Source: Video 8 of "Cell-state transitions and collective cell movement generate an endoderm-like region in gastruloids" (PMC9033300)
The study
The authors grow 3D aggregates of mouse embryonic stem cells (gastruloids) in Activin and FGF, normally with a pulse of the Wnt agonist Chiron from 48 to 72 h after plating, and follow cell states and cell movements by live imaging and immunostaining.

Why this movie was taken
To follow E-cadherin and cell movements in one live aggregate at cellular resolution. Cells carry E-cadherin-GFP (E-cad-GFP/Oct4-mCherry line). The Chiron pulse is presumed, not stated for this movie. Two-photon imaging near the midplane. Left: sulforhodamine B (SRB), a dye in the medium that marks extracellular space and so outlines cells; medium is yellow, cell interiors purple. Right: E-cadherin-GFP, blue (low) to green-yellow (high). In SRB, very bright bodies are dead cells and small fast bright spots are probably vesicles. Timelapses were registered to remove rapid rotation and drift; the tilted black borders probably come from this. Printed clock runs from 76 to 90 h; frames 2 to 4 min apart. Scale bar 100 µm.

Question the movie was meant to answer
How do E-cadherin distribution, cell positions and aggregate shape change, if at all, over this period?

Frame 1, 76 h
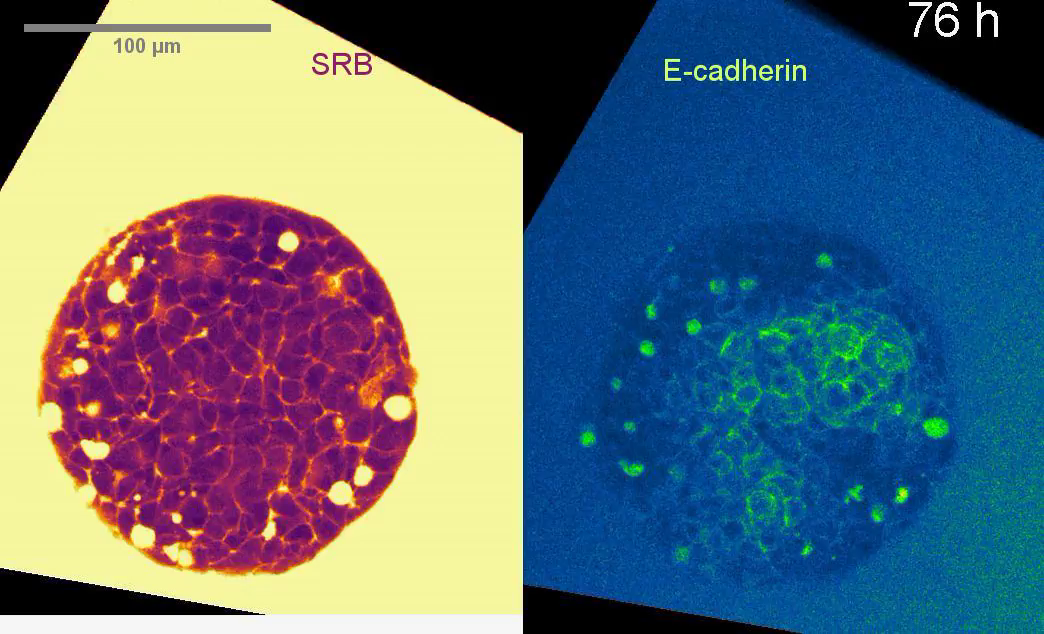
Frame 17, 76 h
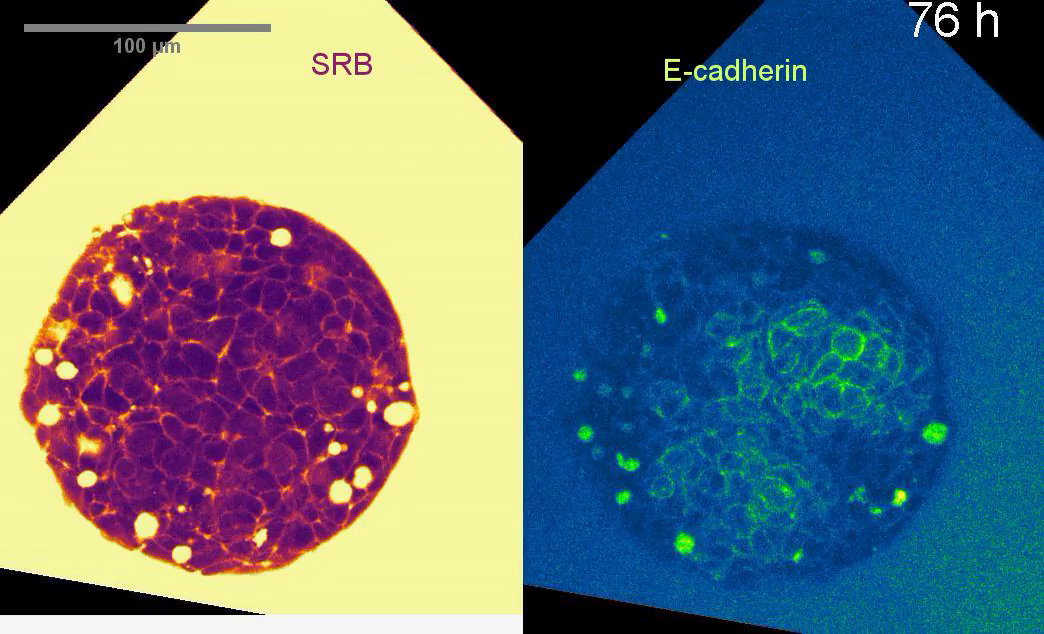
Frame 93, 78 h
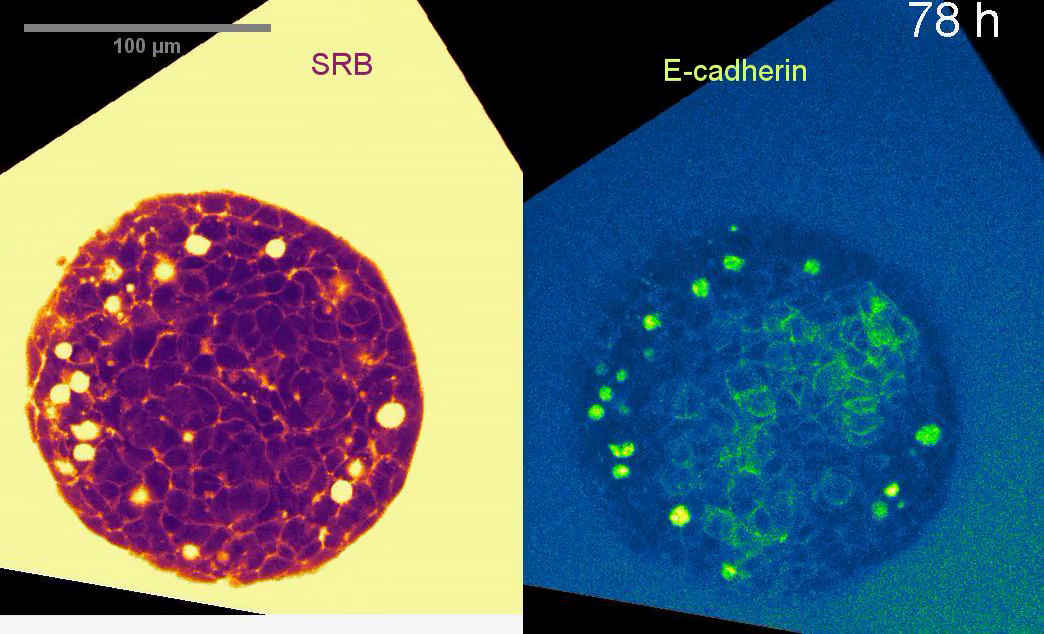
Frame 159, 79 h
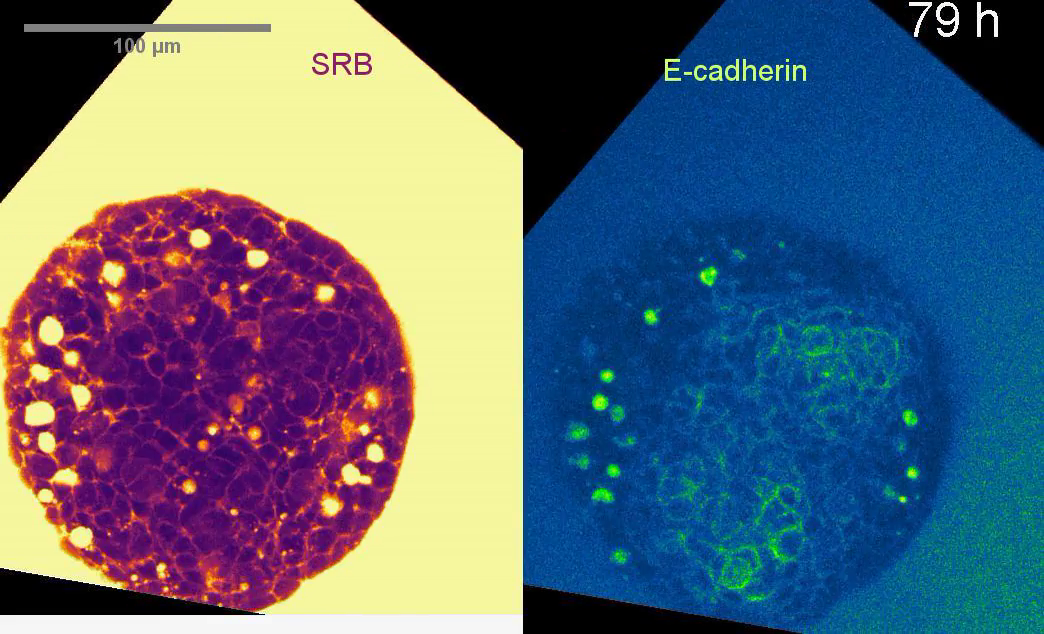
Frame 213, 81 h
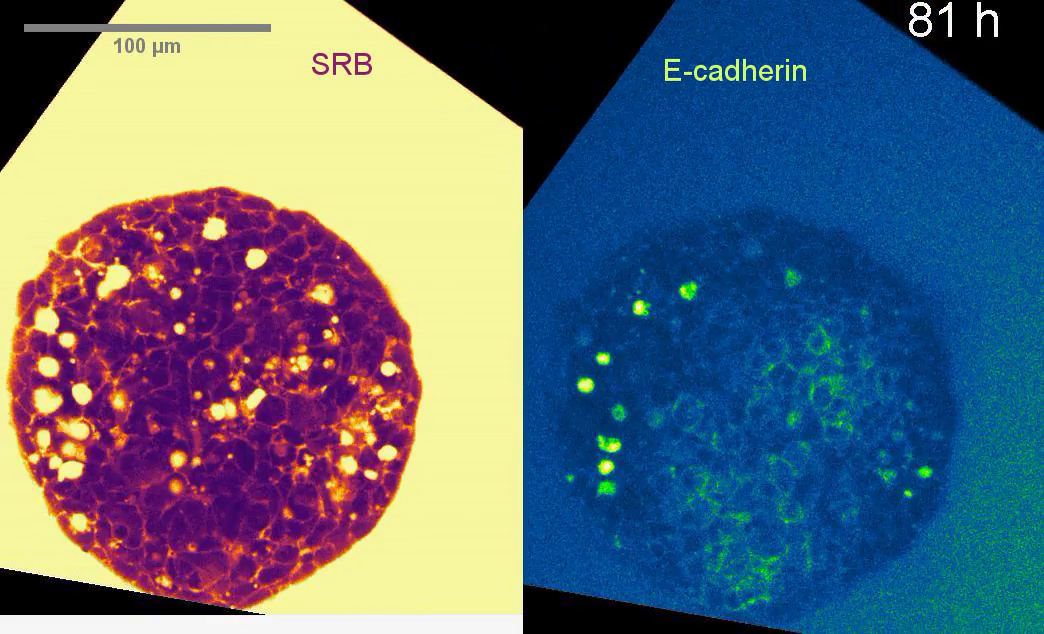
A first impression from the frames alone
Dead cells act as tracers and are carried from a subsurface ring deep into the tissue. Early SRB-bright bodies line the periphery a cell or two below the surface. From about 86 h many lie deep in the low half, several shifting inward together in a preserved order. Dead cells are therefore not simply expelled: the recirculating tissue internalises at least some of them. Deep death in late gastruloids could be misread as hypoxic core death if this history is not known. Local new death probably adds to the pool.

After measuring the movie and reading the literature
Live cells bury some of the dead ones
In mouse gastruloids, some dead cells that first lie just under the surface, opposite the growing tip, end up deep inside as live tissue thickens outside them, probably because live cells stream back from the tip.

Some dead cells in this gastruloid go from just under the surface to deep inside, but fewer than the first reader implied. Of 26 tracks that began within 25 µm of the outline, 18 ended deeper, 8 shallower, and 5 passed 35 µm. The clearest go from 22 to 59 µm and 21 to 63 µm. Of the 11 deep tracks near the end, only 3 began within 25 µm; 5 were first detected at 45 µm or more, so local death, or entry from another plane, also supplies the deep pool. The median depth of all large bodies nevertheless rises from 11 to about 40 µm.

'Carried inward' is also not quite right. The upper bodies hardly move in the image; the surface leaves them. Over some 8 h tissue above one body grows from 22 to 61 µm and the section above its level about fourfold, while the whole section grows 8%. Deep bodies elsewhere mostly go the other way: 10 of 13 tracks first seen deep became shallower, at mid-level or in the tip half. Neighbour order is loose.

The cause is untested. The authors' flow field for this aggregate shows tissue moving back along the flanks and forward through the centre, so I infer that returning live cells pile up outside the old subsurface layer. My own flow estimate is weak support: its axial correlation with body motion is 0.36-0.80, the transverse one 0.15-0.54, residuals are large, and it does not show inflow in the cap. Single-plane images cannot exclude some tilt; cap cells were not tracked, and there is no unpulsed SRB movie.

The population change recurs in 3 of 3 movies that cover the transition, without tracking single bodies. Upper-sector median depth rises from 18 to 61 µm in Video 9 (frames 1-241), 28 to 65 µm in Video 13 (frames 1-211), and about 16 to 93 µm in Video 12 after scale correction, from few bodies. In Video 9 dead material later reappears near the surface. Video 14 opens already buried.

The paper reports the recirculation but removes dead cells from its flow analysis and does not discuss their fate in the text I read. Figure 3A shows the arc at 80 h and deep bodies at 92 h. Inward advection of inert beads in spheroids is known, and another gastruloid study finds apoptosis starting preferentially in central regions. This is a new case of a known kind: in these aggregates the place of a corpse need not be its place of death.

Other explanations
1. Death in depth: 5 of 11 late deep tracks were first detected at 45 µm or more, so it, or entry from another plane, may supply about half or more of the final pool. It cannot explain the 5 tracks followed from 25 µm or less. Sole cause 4%; contributor 85%.
2. Slow tilt or plane drift: not excluded in single-plane data. Against it: smooth section area, one body of constant size, same direction relative to the tip in three more aggregates. For it: the second body shrinks late. Main cause 7%.
3. Even growth: equivalent radius 76.7 to 91.8 µm is too little and normalised radius falls. 3%.
4. Local proliferation in the cap: about two doublings of section area in some 8 h. 12%.
5. Active inward sorting of dead cells: upper bodies almost still in the image; 10 of 13 deep-start tracks move outward. 8%.
6. Registration artefact: depth to the outline does not depend on in-plane rotation or translation. 1%.

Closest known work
Nearest: PMC9033300 (source, opened): same flow and movies; does not discuss burial of dead cells.
PMC7455028 (opened at keywords): models Dorie et al., in which inert beads placed on tumour spheroids are advected inward. Same: inert bodies passively internalised by a live aggregate. Differs: radial flow from rim growth and core death, versus a polarised aggregate burying its own dead at one pole.
PMC13179131 (opened at keywords): mosaic gastruloids; cells starting apoptosis biased to central regions; about 70% of tracked cells contain neighbours' material at 72-96 h. It supports local central death, against a purely buried origin.
PMC10866519 and PMC13752376: seen as titles and openings only.
Left as new: followed dead bodies going from subsurface to deep at the non-tip pole, with a dead-free cap outside them.

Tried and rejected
'Carried inward' as motion through the image: rejected for upper bodies, which barely move while the surface does. Group motion in preserved order: only loose. Tight passive-tracer match with local flow: not obtained. All deep bodies coming from the periphery: rejected, 5 of 11 late deep tracks first detected deep. First Video 12 scale (240 px per 100 µm) was wrong; the bar is 135 px, so its a check lengths are multiplied by 1.78. Video 13 samples at frames 221-271 and some Video 14 samples have leaking masks and are not used. Video 9: the frame 1 mask is notched where dead material meets medium; after frame 241 upper depth stops rising and dead material reappears in the outer 25 µm (up to 11%), against a lasting clean cap. In the main movie bright material in the outer upper 25 µm starts at only 1.8%, peaks at 4.6% and falls to 0.2%, a small absolute change. Literature searches for dead-cell burial in gastruloids or embryoid bodies found no direct match, in open titles and abstracts only.

